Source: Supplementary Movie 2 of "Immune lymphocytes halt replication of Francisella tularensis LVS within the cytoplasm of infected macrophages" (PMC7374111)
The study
The authors infect cultured primary mouse bone marrow-derived macrophages (C57BL/6J) with the live vaccine strain (LVS) of the intracellular bacterium Francisella tularensis. They use fixed and live microscopy to follow where the bacteria are and what becomes of the host cells, with or without added lymphocytes.

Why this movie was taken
It is part of the live, single-cell description of late infection; no lymphocytes or IFN-γ are mentioned for it. Bacteria express GFP (green) and were added at 50 per macrophage. Hoechst (blue) labels the nuclei of all macrophages. DRAQ7 (pink/red) enters only cells whose membranes are compromised and labels their nucleic acid. Single merged fluorescence panel, spinning-disk microscope; cell outlines are not imaged. One frame every 15 min for 24 h, between 24 and 48 h after infection. Scale bar 20 µm by the movie legend (the matching figure legend says 50 µm).

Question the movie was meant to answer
How do the amount and location of bacteria in individual macrophages change over this period, and what happens to infected cells and their neighbours?

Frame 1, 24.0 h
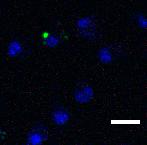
Macrophages normally engulf bacteria and digest them in phagosomes that mature and fuse with lysosomes. *Francisella tularensis* evades this: in other work, it escapes the phagosome within hours using a type VI-like secretion system, then replicates in the cytosol. The host can feed the bacteria until it dies. Leaked bacterial DNA can trigger inflammatory death through AIM2, but LVS activates AIM2 weakly compared with *F. novicida* (PMC10230036), and LVS that escapes and replicates can induce caspase-3 apoptosis (PMC2775408). The movie asks which course individual cells take, and whether bacteria from an infected host reach its neighbours. GFP reports bacterial load, Hoechst marks every macrophage nucleus, and DRAQ7 reports loss of membrane integrity.

At 24 h, infection is very uneven despite 50 bacteria added per macrophage. Of about eight nuclei, only one has strong GFP beside it: a compact, bright focus and a weaker one hug the nucleus, with a dim spot on its far side. The bright focus is probably a cluster of bacteria, but whether they are cytosolic or enclosed cannot be told. A faint signal at the field's edge may be another lightly infected cell. The remaining macrophages have no clear GFP, so they are uninfected, cleared, or carrying too few bacteria to detect. No nucleus shows clear DRAQ7, so membranes appear intact, including the infected cell's. Nuclei about 10 µm wide favour the 20 µm scale.

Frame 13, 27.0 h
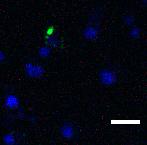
The infected macrophage carries its bacteria through this interval without clear net growth or transfer. Its bright GFP cluster changes shape but stays within a few micrometres of the nucleus, while a dimmer group swings around it, reaches about 15 µm away near a neighbour's nucleus at 26.5 h, then is close again. *Francisella* has no flagella or known actin-tail motility, so the host probably moves these bacteria by reshaping its cytoplasm; without cell outlines, a second host overlapping it cannot be excluded. Bright GFP also appears briefly at the right edge, most clearly at 25.8 h, probably in another infected cell just outside the field.

Its Hoechst signal fades, most clearly after 26 h. With no clear DRAQ7, this is more likely a nucleus leaving focus than membrane rupture, though early nuclear damage is possible.

The neighbours remain active. They crawl, and one GFP-negative nucleus, irregular at 25.5 h, is replaced by two smaller ones about 15 µm apart by 25.8 h, probably by mitosis. The pair stays 12–16 µm apart until 26.5 h, then separates. One comes to lie beside the infected cell, still without clear GFP of its own.

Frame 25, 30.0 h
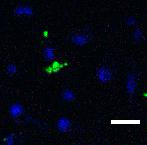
The infected macrophage probably now supports bacterial replication. Both its GFP-positive area and its total GFP signal have risen about threefold since 27 h, and the compact focus that persisted until 28.5 h has opened into a granular mass about 16 µm long, with a smaller group across the nucleus. Spreading of a dense clump and better focus could account for part of the gain. Loosening into many small spots fits bacteria multiplying in the cytosol, but release from a vacuole or reshaping of the host could look similar.

The host tolerates this load so far: its Hoechst signal is clear again from 27.5 h and no DRAQ7 appears, so the earlier fading was focus, not nuclear damage.

The small-nucleus neighbour leaves after 27.5 h, and a paired nucleus, binucleate or two cells, passes nearby; neither gains clear GFP. In other work, macrophages can take *Francisella* from a live infected cell on contact, by a trogocytosis-like process (PMC4786427); no such transfer is detected here, although contact itself cannot be seen. GFP reappears at the right edge at 30 h, probably in another infected cell beyond it.

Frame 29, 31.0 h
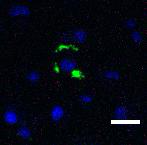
The infected macrophage moves and redistributes its bacteria, with no clear further growth. Its nucleus shifts roughly 14 µm within the first 15 min, then largely stays put, while most neighbouring nuclei move less, so this is host movement rather than drift of the field. The granular mass splits into groups on several sides of the nucleus. By 31 h, a compact cluster and a smaller one lie close to it, and a thin arc about 15 µm long curves around it several micrometres away. Cytoplasmic flow and reshaping during crawling probably carry the bacteria. The arc may trace the host's margin or bend around an unlabelled vacuole, but the upper neighbour's nucleus lies just beyond it, so an overlapping cell remains possible.

Total GFP area is similar, as expected if bacteria need hours to double. The host nucleus keeps its Hoechst signal without clear DRAQ7, so dispersal does not reflect lysis. Faint GFP travels near another macrophage's nucleus at the field's lower edge, probably a light infection.

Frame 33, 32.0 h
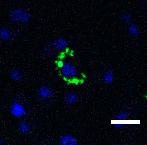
The infected macrophage spreads its bacteria around its own nucleus, and the arc seen at 31 h now looks like part of that cell. Separate GFP bands link up by 31.5 h into a chain, which becomes a near-complete ring about 20 by 26 µm at 31.75 h, then thins on one side. Over the hour the upper neighbour's nucleus crawls about 13 µm past while the arc stays with the infected nucleus, which weakens the overlapping-cell explanation.

The nucleus sits off-centre in the ring, beside a GFP-poor region; a vacuole or bacteria-excluding organelles could fill it. Bacteria probably spread through the surrounding cytoplasm, but a round focus about 4 µm wide persists from 31.5 h. It could be a dense clump or an enclosed group. Double-membrane vacuoles holding *Francisella* have been seen in mouse macrophages and were first read as autophagic; later work found autophagy rarely targets the bacterium, and suggests some form when a cell takes bacteria from a neighbour (PMC6499538).

GFP area and total signal both rise about one and a half times within the hour. Dispersal alone would raise area more than total signal, so growth probably contributes, with focus still possible. Without clear DRAQ7 the host remains intact, and approaching neighbours gain no clear GFP.

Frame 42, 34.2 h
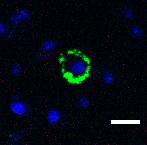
The infected macrophage probably now supports further bacterial replication while staying intact. Its GFP holds level until 33 h, then climbs to about one and a half times its 32 h area and signal, mainly as the band along one side of the nucleus thickens into a crescent. The gain lasts through several frames as the ring keeps changing shape, and signal rises with area, so dispersal alone explains it poorly, although focus could still contribute.

The ring, about 23 by 26 µm, is hardly larger than at 31.75 h: bacteria are filling the same zone rather than spreading outward. Organelles or a vacuole may keep them from the centre, or the ring may follow the host's margin. The round focus slides around the nucleus, joins the band by 33.5 h and remains a bulge there; whether any membrane enclosed it is still unknown.

Hoechst persists without clear DRAQ7. Neighbours crawl, one nucleus moving about 17 µm away, and none gains clear GFP.

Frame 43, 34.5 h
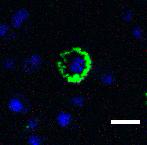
The infected macrophage redistributes its bacteria around a nucleus that barely moves. The thick GFP band, mostly on one side at 34.2 h, now continues up the flank toward the right-hand neighbour, while the opposite side holds only small separate spots. The bulge on the band also lies about 6 µm further along, if it is the same clump. Fifteen minutes is short for bacterial doubling, so host cytoplasmic flow or a shift in focus probably explains most of this. The ring, about 24 by 26 µm, is no wider than its usual fluctuation. Hoechst persists without clear DRAQ7, so the heavy load has still not visibly breached the membrane.

Near the lower edge, a faint GFP spot and a dim nucleus appear to move together by roughly 13–15 µm, supporting a lightly infected macrophage that carries its bacteria as it crawls. GFP shows again at the right edge, where it has come and gone in earlier frames, so another infected cell probably lingers just outside the field; its nucleus is not visible. The heavily infected cell's nearest neighbours remain GFP-negative.

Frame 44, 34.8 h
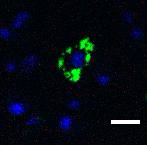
The infected macrophage probably changes shape and gathers its bacteria into clumps. Within 15 min the near-continuous band breaks into two large GFP masses at opposite ends of the cell, with smaller groups along both flanks. The infected zone lengthens from about 25 to 31 µm along the line between the masses, and the nucleus shifts about 4 µm toward the upper one. Host elongation with cytoplasmic flow would explain this; a focus shift could add to it. Total GFP area is similar, so this is redistribution rather than new growth.

Such rapid break-up argues against one fixed structure holding the bacteria in a ring. The clumps could be cytosolic colonies or enclosed groups. A small GFP loop beside the lower mass, about 4 µm across with a dim centre, might be bacteria around a vesicle, but it is near the limit of resolution.

Hoechst persists without clear DRAQ7, so clumping is not accompanied by detectable lysis. The nearest neighbours shift only a few micrometres and stay GFP-negative.

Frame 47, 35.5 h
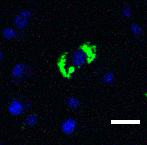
The infected macrophage keeps rearranging its bacteria, and the clumps of 34.8 h prove temporary. Within 15 min they merge into two facing crescents: one pressed against the nucleus on the flank toward the right-hand neighbour, the other across a GFP-poor region on the opposite side. This two-part layout then lasts to 35.5 h, while the nucleus shifts only a few micrometres. Total GFP area changes little, so host flow and shape change explain this better than growth. The GFP-poor region probably holds organelles or a vacuole.

A round focus about 4 µm wide separates from the far crescent by 35.2 h and touches its lower end again by 35.5 h. It resembles the earlier focus, although the two cannot be linked with certainty. Its coherence suggests a tight colony or an enclosed group. The small loop at 34.8 h did not persist, weakening the idea of a stable bacteria-lined vesicle.

Hoechst persists without clear DRAQ7. Neighbours crawl on, and the nearest remain GFP-negative.

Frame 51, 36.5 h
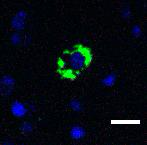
The infected macrophage cycles its bacteria between two arrangements, apparently as it changes shape. The crescents first compact into two dense masses at opposite ends of a zone about 33 µm long at 35.8–36.0 h. The upper mass then extends a band over the nucleus, and by 36.5 h a broken ring has re-formed, about 29 by 20 µm and so still longer than wide, unlike the rounder ring of 34.5 h. Host elongation followed by partial rounding would explain this: bacteria collect at the poles, then are carried back around the nucleus and its neighbouring GFP-poor region. GFP in this cell is only about a tenth higher than at 35.5 h, so growth is not clear. The round focus blends into the lower mass, which weakens the case for a stable enclosed group without excluding it.

Hoechst persists without clear DRAQ7. At the right edge, a large GFP mass moves into view, peaks at 36.0 h and leaves by 36.5 h, probably inside a second heavily infected, crawling macrophage. Neighbours with visible nuclei keep moving, and the nearest remain GFP-negative.

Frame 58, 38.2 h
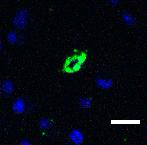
The infected macrophage abruptly contracts, perhaps beginning to die, after more than an hour of relative stability. From 36.8 to 38.0 h, bacteria fill the gaps in a ring about 25–28 by 21–24 µm that surrounds the nucleus. GFP area and signal rise by about 15%, so any growth is now slow. By 38.2 h, the GFP-positive zone has collapsed to about 21 by 14 µm, its area falling by more than 40% in 15 min. Its hollow centre is only a few micrometres wide, and little Hoechst remains visible there. Nearby nuclei stay sharp, so a field-wide focus change is unlikely, but this cell could have rounded up or tilted out of the plane.

Collapse of the cytoskeleton or early cell death could pull the bacteria inward. DRAQ7 is still not clear, so membrane rupture is not shown; the smaller GFP area may reflect packing, bacterial loss or focus.

Below, the crawling, lightly infected macrophage's nucleus moves roughly 12 µm with small GFP spots around it, so its infection predates the collapse. The collapsing cell's nearest neighbours gain no clear GFP.

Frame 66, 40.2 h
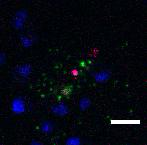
The infected macrophage dies, first condensing its nucleus and breaking into bacteria-filled bodies, then losing membrane integrity, which supports reading the collapse at 38.2 h as early death. By 38.5 h its GFP is packed into rounded bodies, the largest about 6 µm wide, beside a Hoechst remnant. By 39.0 h that remnant covers less than half the nucleus's earlier area and shines about twice as brightly, as expected of condensed, pyknotic chromatin. This arrangement barely changes until 39.5 h, with only a fleeting DRAQ7 spot at 39.0 h.

Shrinkage, chromatin condensation, fragmentation and late permeability fit apoptosis followed by secondary lysis better than pyroptosis, which usually opens the membrane within minutes; caspase activity is not shown.

Between 39.8 and 40.0 h the nucleus of a neighbour without clear GFP moves about 20 µm toward the dying cell, and the bodies split into two groups. DRAQ7 labels two compact pieces between the upper ones, while the lower group, which keeps Hoechst, lies about 12 µm nearer that neighbour. The neighbour may be pulling the dying cell apart, but its outline is unseen and uptake is not yet evident. By 40.2 h the bodies break up, leaving DRAQ7-positive remnants and weak GFP spots scattered over some 40 µm. Bacteria have probably been released, though leaked GFP or bacteria drifting out of focus could explain the signal loss.

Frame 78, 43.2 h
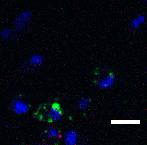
Neighbouring macrophages probably clear the dead cell by efferocytosis and become infected in doing so. Within 15 min, by 40.5 h, most GFP spots in the open disappear, and an irregular GFP cluster appears against the nucleus of the macrophage that had approached from below, with a DRAQ7-positive patch touching it. This cluster holds roughly a third of the GFP the dying cell carried before break-up. The patch is gone by 41.2 h, while the cluster packs into a round mass about 5–6 µm wide and smaller groups spread across a 20 µm zone beside the nucleus. Arrival of host nucleic acid with the bacteria favours engulfed debris over uptake of free bacteria alone, although attachment to the surface is possible at first.

Two other neighbours gain DRAQ7-positive pieces. One piece travels from about 24 µm to 9 µm from the lower, already lightly infected macrophage's nucleus between 40.5 and 41.0 h, then stays within 6–9 µm of it. The right-hand neighbour has a piece beside its nucleus from 40.5 h and loses it by 43.2 h, perhaps by digestion, as GFP spots around its nucleus become clearer.

The recipients' own nuclei stay DRAQ7-negative, so they appear intact. Whether their bacteria are alive, enclosed or replicating is not shown.

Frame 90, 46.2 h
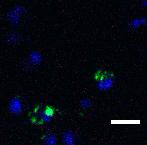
The right-hand neighbour probably now supports bacterial replication, completing transfer from the dead host to a new one. Its few faint GFP spots at 43.2 h gather into a cap beside the nucleus by 43.8 h and, with fluctuations, become a brighter granular cluster about 13 by 8 µm by 46.2 h, with about five times the signal. Six hours since the first host broke up is enough for phagosomal escape and early growth known from other work. Fivefold in three hours outpaces the first host's tenfold gain over 27–34.5 h, so clustering, focus or further uptake probably add to growth.

The lower-left recipient behaves differently. Its total GFP rises little, and its round mass stays about 6 µm wide and keeps to the nucleus as that shifts roughly 6 µm, suggesting engulfed, still-packed debris or a dense colony. Its scattered bacteria resolve into fewer, brighter clumps, probably mostly by aggregation.

The lower neighbour's DRAQ7-positive piece disappears between 43.8 and 44.0 h, perhaps digested or moved out of focus, and its GFP stays faint, so uptake need not lead to rapid growth. Faint GFP spots also lie near the small central nucleus until about 44.2 h. The recipients' nuclei remain DRAQ7-negative, and the macrophages farther up stay without clear GFP.

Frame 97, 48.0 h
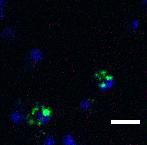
The right-hand recipient probably keeps supporting bacterial growth. Its GFP cap opens into separate groups, then brighter clumps reach over the nucleus, most clearly from 47.8 h, so by 48 h the infected zone is about 13 by 12 µm, up from 13 by 8. Its GFP area is about one and a half times that at 46.2 h and its signal 1.7 times. Cytoplasmic flow could explain the spread over the nucleus but not the added signal; growth probably does, with focus as an alternative.

The lower-left recipient holds its load without clear growth. Its 5–6 µm mass persists beside the nucleus, neither dispersing nor visibly digested, and its smaller groups sit in a broken ring about 16 µm across, reminiscent of the first host's. The mass could be a dense colony or bacteria still enclosed in engulfed debris.

Faint GFP spots also lie by the left neighbour's nucleus from 46.5 to 47.8 h, and again beside the small central nucleus from 47.5 h, suggesting light infections or debris. No nucleus shows clear DRAQ7, so the movie ends with infection spread after one host's death and the recipients apparently intact; the upper macrophages remain GFP-negative.

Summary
Macrophages normally digest engulfed bacteria. *Francisella* is known from other work to escape into the cytosol and multiply there. At 24 h, one macrophage carried a compact GFP focus beside its nucleus, while most neighbours had no detectable bacteria. Its total GFP rose about tenfold between 27 and 34.5 h, with short plateaus, and only slowly from then to 38.0 h, as the clump opened into a granular mass and then a ring around the nucleus (31.75–34.5 h). Host shape change and cytoplasmic flow probably kept rearranging the bacteria between ring and clumps (34.8–37.0 h). The cell stayed clearly DRAQ7-negative until after it contracted at 38.2 h. Its nucleus then condensed and it fragmented into bacteria-filled bodies (38.5–39.0 h), and DRAQ7 clearly labelled remnants by 40.0 h, as a neighbour closed in. The bodies broke up by 40.2 h, scattering GFP spots. Neighbours acquired GFP and DRAQ7-positive debris by 40.5 h, probably by efferocytosis. The right-hand recipient's GFP then rose about ninefold from 43.2 to 48 h, probably in part through bacterial growth, while the lower-left recipient kept a dense mass and a broken ring without clear growth. Both appeared intact at 48 h.

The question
The movie answers this partly. In one macrophage, GFP clearly increases and moves from a compact focus to a perinuclear ring and clumps (24.0, 32.0 and 34.8 h). Total signal rises along with area, so dispersal alone does not explain the gain, although focus limits a growth rate. The same cell clearly dies (38.2–40.2 h). Detectable infection of its nearest neighbours follows its break-up rather than earlier proximity (40.5–43.2 h), and two recipients carry substantial GFP at 48.0 h. This strongly supports transfer through death and uptake of debris, but from one event. Transfer between live macrophages on contact is known for *Francisella* (PMC4786427); none is detected here, though contacts are unseen. Without cell outlines or membrane markers, the movie cannot show whether bacteria are cytosolic or enclosed, and GFP does not prove they are alive.

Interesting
1. Bacteria repeatedly surround a GFP-poor zone beside the host nucleus (32–38 h), and a broken ring recurs in a recipient at 48 h. Organelles or a vacuole may exclude them, or the ring may follow the cell margin; in the paper's DIC movie, GFP fills a heavily infected macrophage out to its outline, which favours the outer edge being the margin. The pattern is clear, its cause uncertain. Membrane, Golgi and LAMP1 markers in three dimensions would test this.

2. The host contracts almost two hours before clear DRAQ7 labelling, and condenses its nucleus and fragments about an hour before. This suggests apoptosis with secondary lysis rather than rapid AIM2-driven pyroptosis, which fits weak AIM2 activation by LVS (PMC10230036). Inflammasomes can also produce apoptotic morphology when gasdermin D pores fail (PMC7408007), so the trigger stays open. I am moderately confident, from one cell. Live caspase-3/7 and annexin V reporters, plus AIM2- or gasdermin D-deficient macrophages, would test it.

3. Recipients handle similar debris differently: one cluster spreads and brightens, while a 5–6 µm mass stays packed and DRAQ7-positive pieces vanish. Escape from the efferosome may vary between cells. The difference is clear, the mechanism a guess. Galectin-3 and LAMP1 reporters, a bacterial viability reporter, and blocking phosphatidylserine recognition would test escape, survival and entry route.

